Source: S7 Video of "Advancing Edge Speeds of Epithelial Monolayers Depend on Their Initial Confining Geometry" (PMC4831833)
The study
The authors grow epithelial cells (MDCK, a control epithelial line, and MCF7, a breast cancer line) to confluence inside circle, square or cross-shaped openings in a silicone (PDMS) stencil on collagen I coated plastic dishes. They peel the stencil off, film the cells, and measure their movement by particle image velocimetry and cell tracking.

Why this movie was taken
It shows untreated MDCK cells that had been confined in the cross. The view is one arm of the cross, with its tip (the 'vertex' in the paper) towards the bottom and the straight sides of the arm to left and right; the arm joins the rest of the sheet at the top. Phase contrast, 10X objective, single panel, no fluorescent marker. The printed clock runs from 00:00 hrs, stencil removal, to 16:00 hrs. Images were acquired every 10 min; the interval between movie frames is not stated for this file. Scale bar 200 µm.

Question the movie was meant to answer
How do cells at different positions along the border of the arm behave after the confinement is removed?

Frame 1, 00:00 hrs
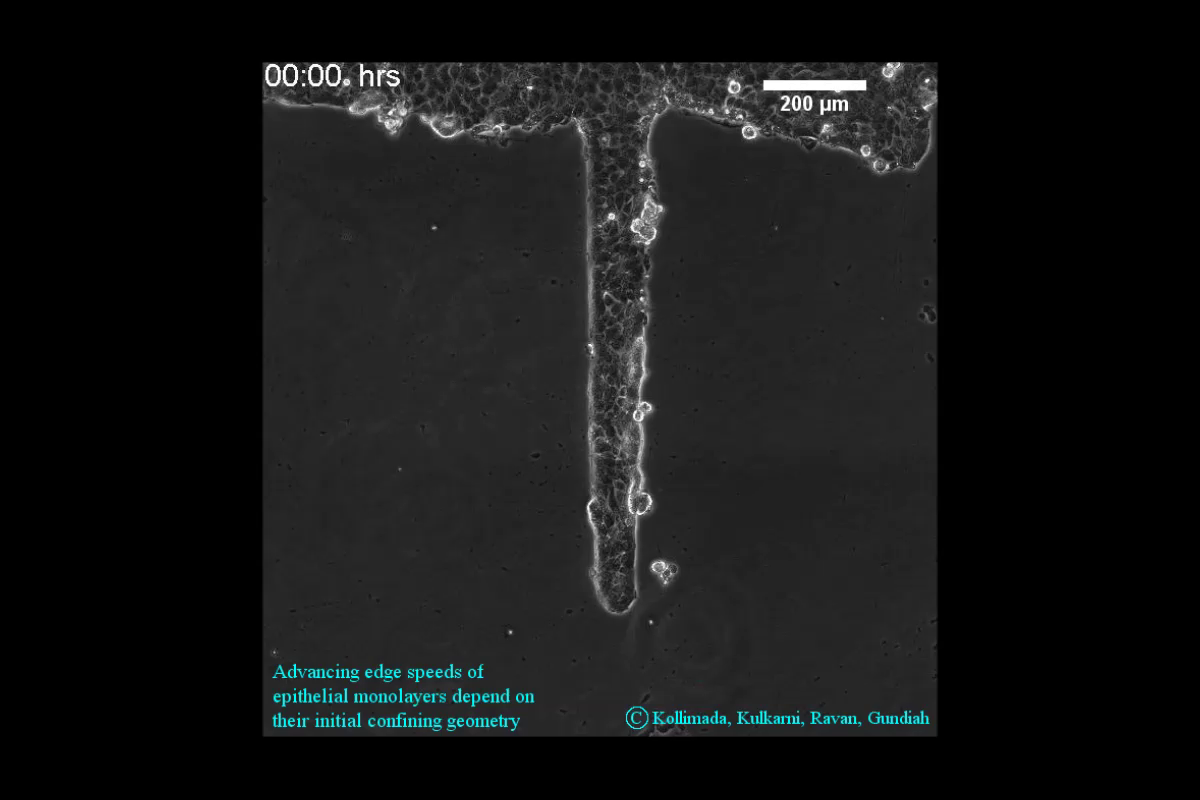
The system is a confluent MDCK sheet, kidney epithelial cells joined by E-cadherin junctions linked to actomyosin and gripping collagen I through integrins. In MDCK sheets generally, crowded cells are held in place by their neighbours. When an edge is freed, border cells extend Rac-driven lamellipodia and pull on followers through their junctions, while actin cables along the border can restrain it and some cells become leaders. Peeling off the stencil therefore offers free collagen without deliberately wounding the cells, and the cross asks whether a border cell's position matters: at the strongly convex tip, along the straight flanks, or at the concave corners where the arm meets the main sheet.

At stencil removal the arm still keeps its mould's shape, roughly 1 mm long and about 100 µm wide, so only several small, tightly packed cells span it and none is far from a free edge. The flanks are smooth and nearly straight, with a bright phase halo suggesting a thick, steep margin, and no broad lamellipodia or leader cells are evident. The rounded, refractile clumps on the right flank and near the tip are probably loosened or dying cells, perhaps disturbed by the peel. The surrounding collagen is essentially empty, so later cover should come mainly from this sheet.

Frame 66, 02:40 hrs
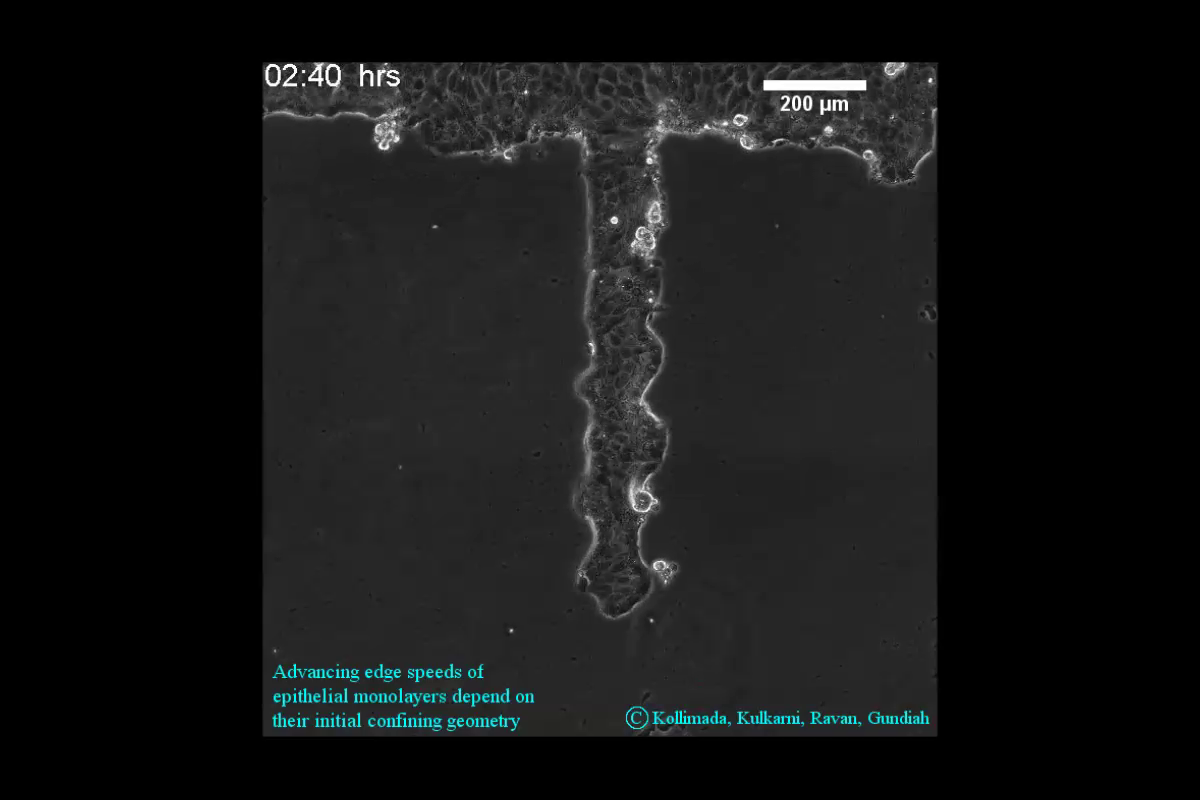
The border has begun to advance after a short lag, and it does so in patches. The outline hardly moves in the first 40 min; by about 01:20 shallow lobes appear, which keep growing to 02:40. The border cells probably need this time to re-polarise and build Rac-driven lamellipodia. The outer two-thirds of the arm leads: lobes on both flanks reach roughly 25-50 µm, while the stretches between them barely move, perhaps held by actin cables or simply lacking active protruders. The cells around the tip fan out sideways, widening it from about 80 to 140 µm, yet the apex advances only about 10 µm.

The left flank near the arm's base stays nearly straight, but the sheet edge beside the arm moves forward, so the right corner is filling. Many arm cells look larger and flatter, suggesting that early cover comes mainly from spreading as crowding is relieved, although division cannot be excluded.

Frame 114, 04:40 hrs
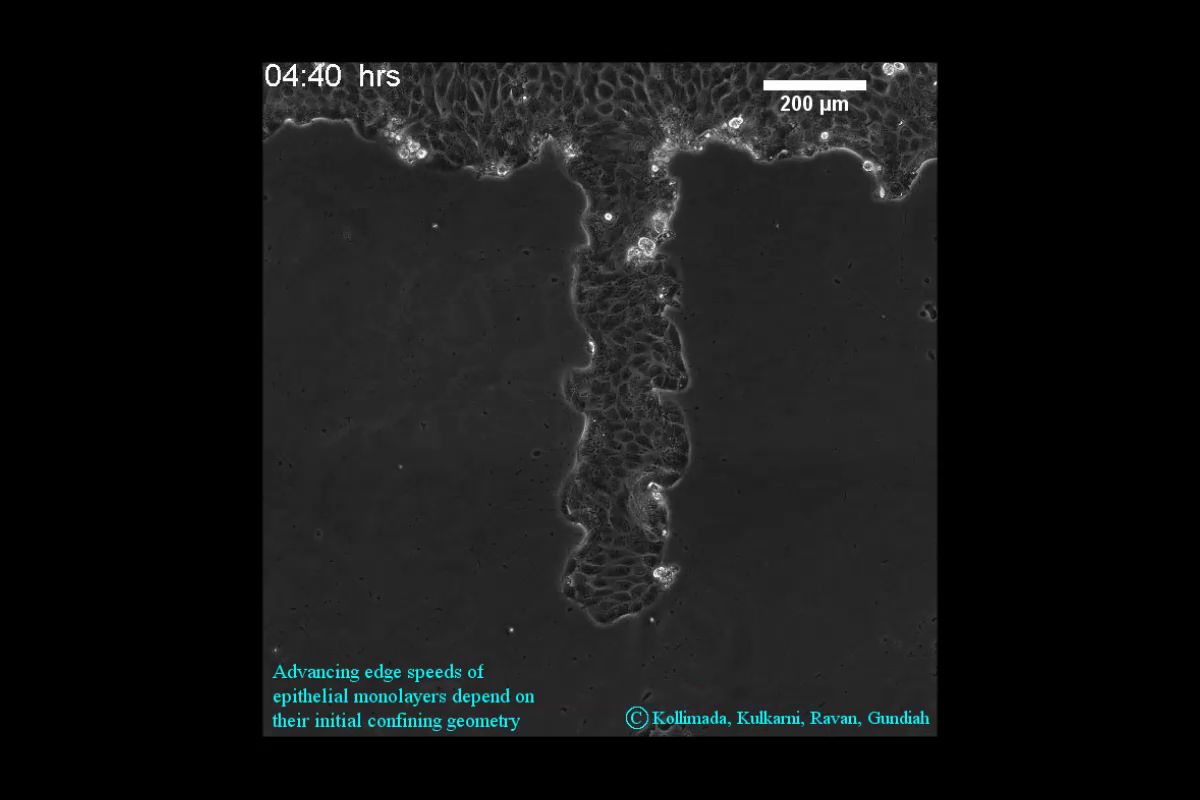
The arm is now widening along nearly its whole length, while elongating little. The border cells push both flanks outward, taking mid-arm from roughly 110-150 to 180-240 µm across in two hours, yet the apex gains only about 15 µm. Near the tip the cells lie elongated across the arm, as expected if opposing borders pull on followers through their junctions; the small number of cells behind the apex may limit its advance, though phase contrast cannot show forces.

The left flank near the base, quiet until about 03:20, bulges by 04:00, so its cells were delayed rather than unable to move. Both corners are filling as cells advance from the flank and the neighbouring sheet, leaving a sharp cleft on the left. On the right flank, some gaps between lobes fill, but one lobe now overhangs its neighbouring notch. A few left-flank points barely move, perhaps held by local actin cables or weak protrusion. Interior cells look larger, supporting spreading as the main early source of cover.

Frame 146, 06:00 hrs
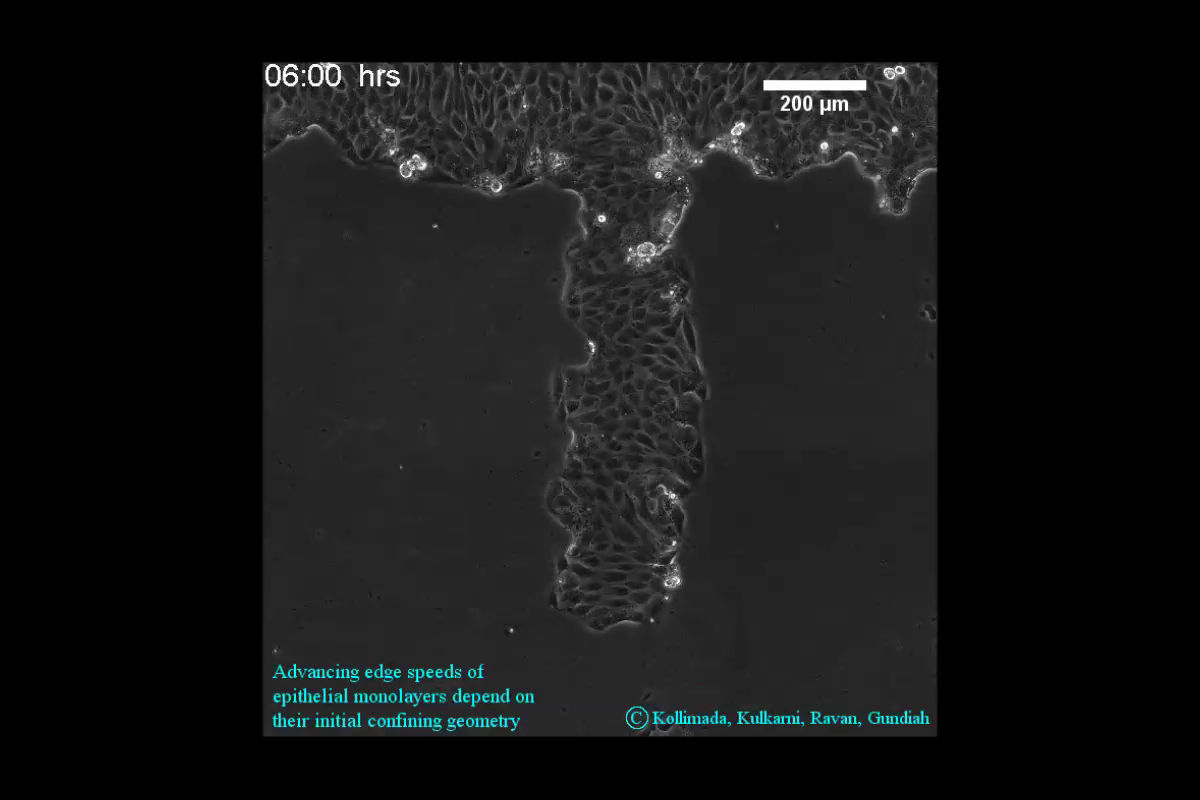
The left concave corner is now the fastest-moving part of the border. Its sharp cleft retreats by roughly 90-100 µm in 80 min, leaving a blunt junction, while the adjoining sheet front and most of the flanks advance only about 20-35 µm. Cells closing in from two sides can make a cleft apex outrun either border; pulling by a contractile actin cable across the concavity may help, but phase contrast cannot show it. The right corner fills far less, so concavity alone does not set the speed.

The flanks keep moving outward, widening mid-arm to about 240-295 µm, and the apex again gains only around 15 µm. On the right, the cells of the overhanging lobe and its neighbour meet, closing most of the notch into a more continuous front.

One left-flank notch stays fixed at a small refractile body, so a dying or detached cell may obstruct protrusion there, an alternative to the actin cable suggested earlier.

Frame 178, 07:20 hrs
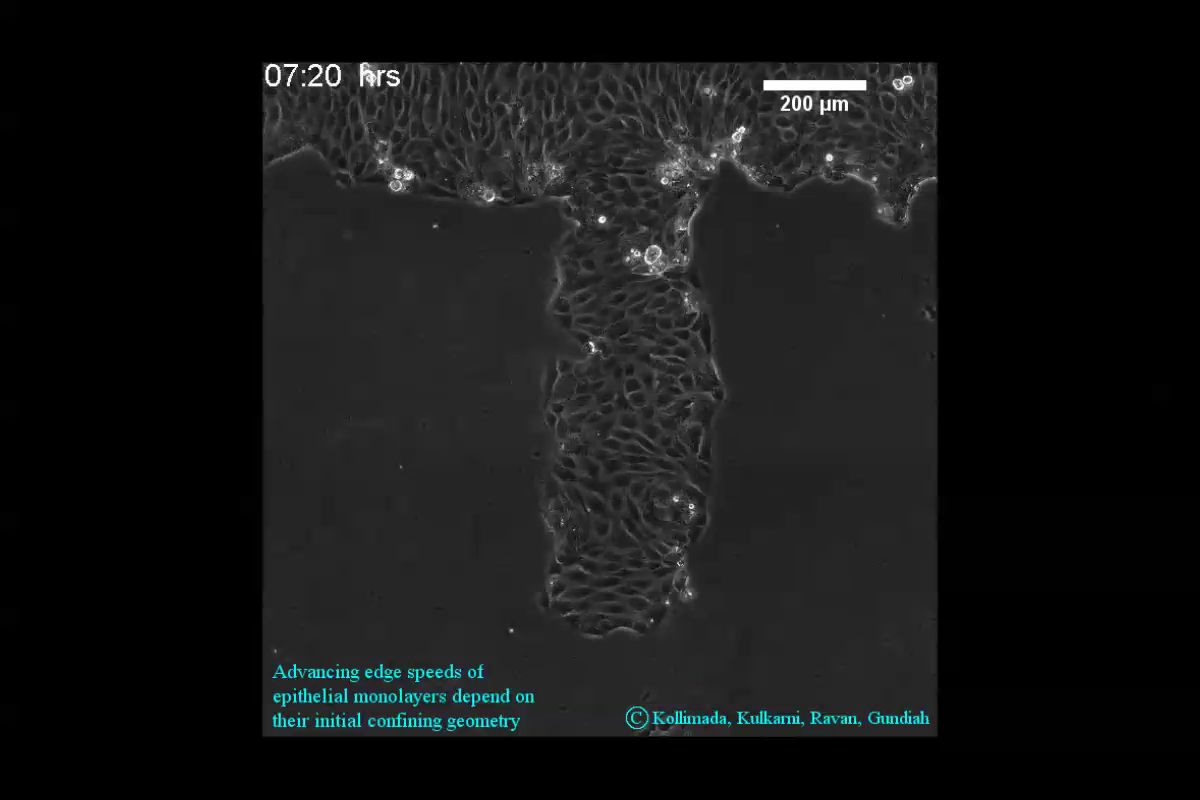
The arm's border is becoming more continuous as lagging stretches catch up with their neighbours. Cells in the lower-left flank notch advance about 40 µm while the adjacent lobe gains under 10 µm; cells along the right recess near the base also move out by roughly 30-40 µm. Lagging cells may be pulled by both neighbours, or may simply have more free collagen to enter.

Most other flank cells gain 20-30 µm, bringing mid-arm to about 310-350 µm, but the apex adds only about 10-15 µm. The left corner has slowed after its surge: its cells now advance about 20-35 µm, no more than the outward movement of its two borders predicts, consistent with a cleft-closing burst.

The refractile body still marks a stationary point on the left flank. Its notch narrows as cells approach from both sides, supporting local obstruction without proving it. Inside the lower right arm, cells curve around the closed notch, perhaps reorienting as opposing borders and the former lobe pull in different directions.

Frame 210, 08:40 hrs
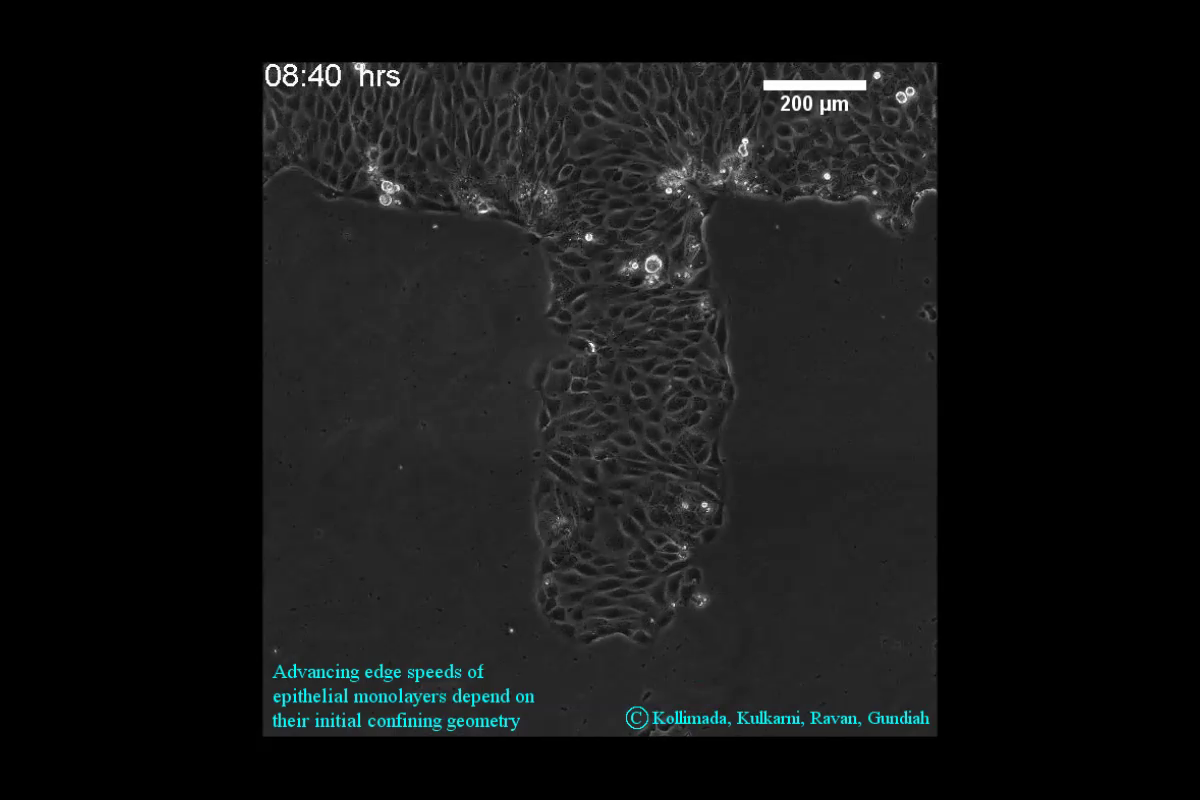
Both concave corners are now filling faster than most of the neighbouring border. On the right, the cleft's apex retreats by roughly 65-75 µm, mostly after 08:00, while most of the sheet front and flank beside it gain about 20-40 µm. That late burst resembles the left corner's earlier one, suggesting that closing a cleft from two sides is a shared behaviour with different timing; a contractile actin cable could contribute, unseen here.

At the left corner, cells erase the small step and push out diagonally by about 60 µm. Behind the border a refractile body shifts about 40 µm diagonally the same way, and a granular patch about 25-30 µm toward the front, probably carried by the moving sheet. Cells at the arm's base also move tipward, at roughly 10-20 µm/h, so followers move too and the main sheet has begun to feed the arm.

Mid-arm reaches about 350-380 µm, but the apex again gains only about 10 µm. The left-flank notch remains anchored at its stationary refractile body, while a lower-right lobe outruns cells nearer the tip, opening a new indentation.

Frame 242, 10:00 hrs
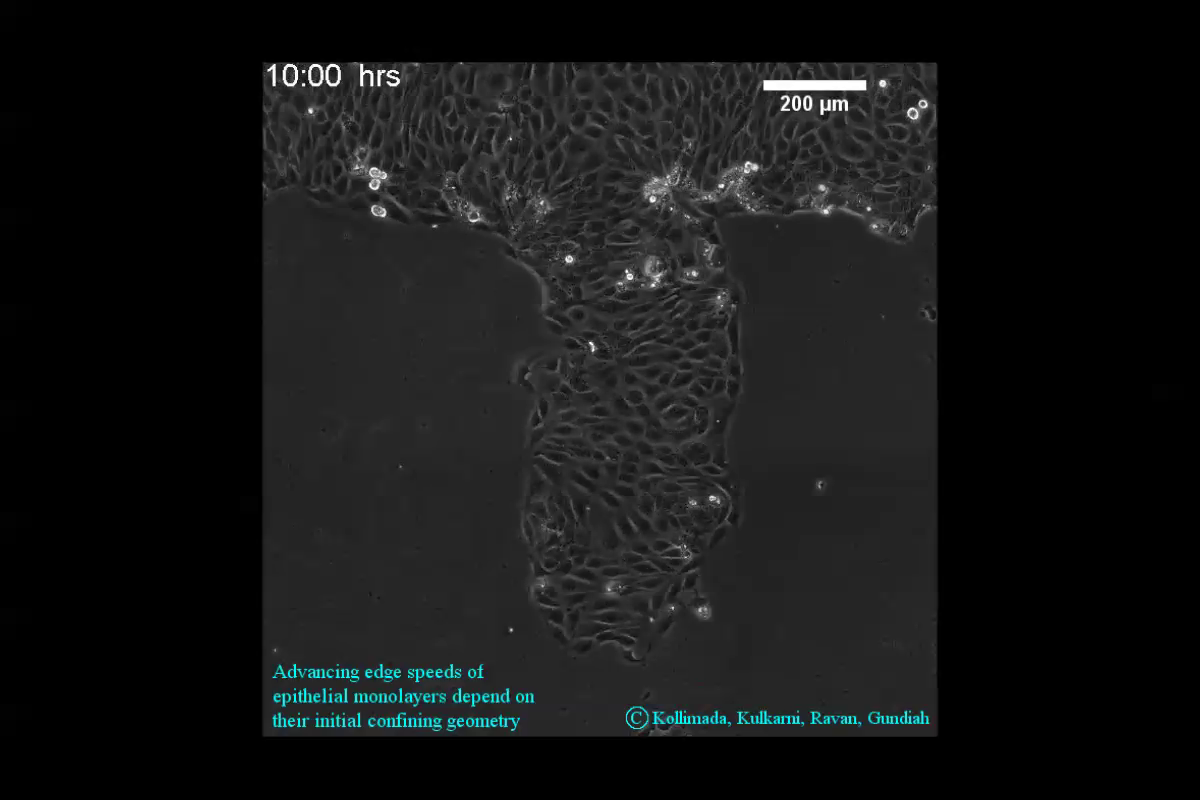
The cells at the tip are now advancing about as fast as many flank cells. Most of the apex gains about 20 µm and one projecting cell about 30 µm, after steps of roughly 10-15 µm, so convexity alone does not fix a low speed. The widened arm may now supply enough followers and relieve the sideways pull on tip cells, though neither force nor cause is visible. On the right near the tip, cells still lag and leave the indentation open.

The left concave corner keeps filling: cells replace its angle with a smooth arc about 50 µm further out, against some 30 µm for the sheet front and 15 µm for the adjoining flank. That rounding fits tension along a curved border, but crawling from both sides would also produce it. The right corner gains about 45 µm, slower than its earlier burst.

At the anchored left-flank notch, the lobe below pushes out about 40 µm while the refractile body stays put, deepening the notch and reversing the earlier narrowing. Mid-arm reaches about 385-420 µm.

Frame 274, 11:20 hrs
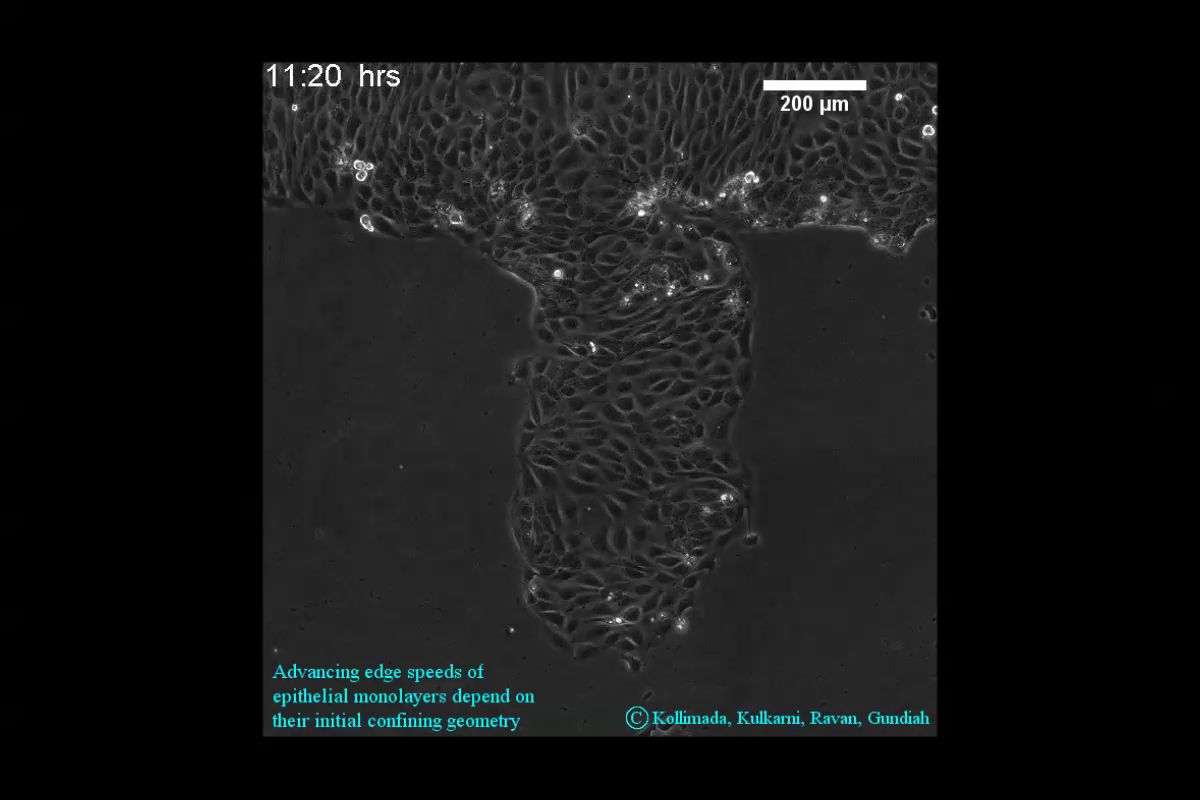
The left concave corner is being converted into an oblique front. Its upper part advances diagonally by about 50 µm while the lower part and much of the adjoining front gain 20-30 µm. Behind this front the sheet has begun to stream sideways: granular and refractile bodies near the corner drift roughly 30-40 µm away from the arm's axis, nearly along the front, and cells farther left move the same way at about 15 µm/h. Only the body closest to the corner moves obliquely toward the gap. Followers are therefore moving, but no longer simply behind the border. The right corner advances by about 55 µm. Part of this corner advantage is geometric, because two borders moving outward displace their junction diagonally; any extra pull from an actin cable remains unseen.

The apex gains about 20 µm, but mainly through a narrow projection of one or a few cells, so the tip has not sustained its earlier faster advance. Mid-arm reaches about 415-450 µm.

Cells above the left-flank notch crowd across it, making it shallower. The stationary refractile body now lies well behind the border, weakening the idea that it still anchors the notch. A small body tethered to the lower-right lobe could be a detaching cell or captured debris.

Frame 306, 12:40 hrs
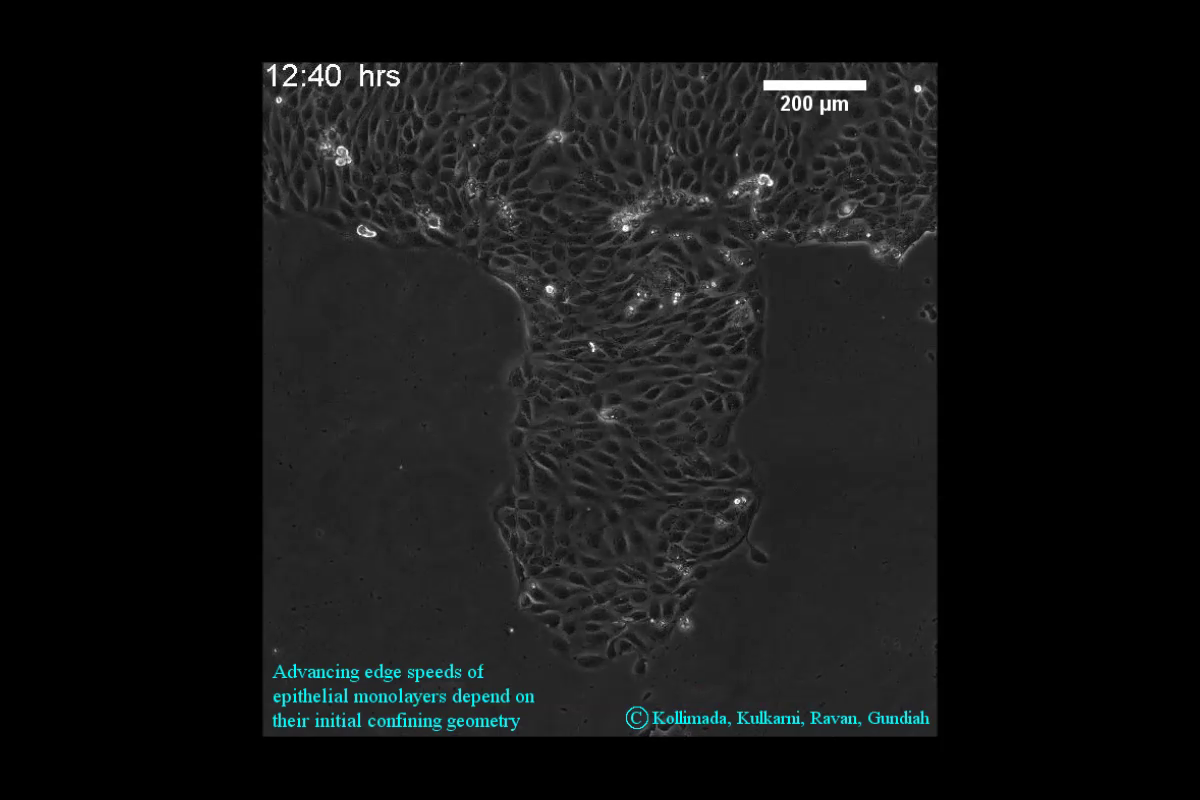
The opposing borders keep drawing the arm's cells apart. Granular bodies behind the left front drift about 30-50 µm left and those near the right flank about 15-30 µm right, while the refractile body nearest the left corner and the granular band at the base also move about 30-35 µm tipward. Upper-arm cells become more elongated crosswise, fitting junctional pulling on followers, although tension is not measured. Far to the left, a refractile clump travels about 55 µm sideways and deeper into the sheet and cells around it stream along the front, an early sign of swirling.

At the left corner, cells gain only about 20-30 µm, little more than the sheet front beside it, and fill the step above the stalled flank lobe into a smoother arc. The right corner's 45 µm advance is close to what its two borders' outward movement predicts, so neither corner now needs an extra cable pull.

The lower left lobe gains about 25 µm and the right about 15 µm, widening the arm to about 425-515 µm, while the right mid-flank indentation lags and the apex adds no more than 10 µm. The tethered lower-right body moves outward as a teardrop on a thin stalk, making a cell likelier than debris; a similar cell protrudes at the apex. Both may have weakened neighbour contacts. One tip cell rounds brightly at 12:00 and is gone by 12:40, in mitosis or dying.

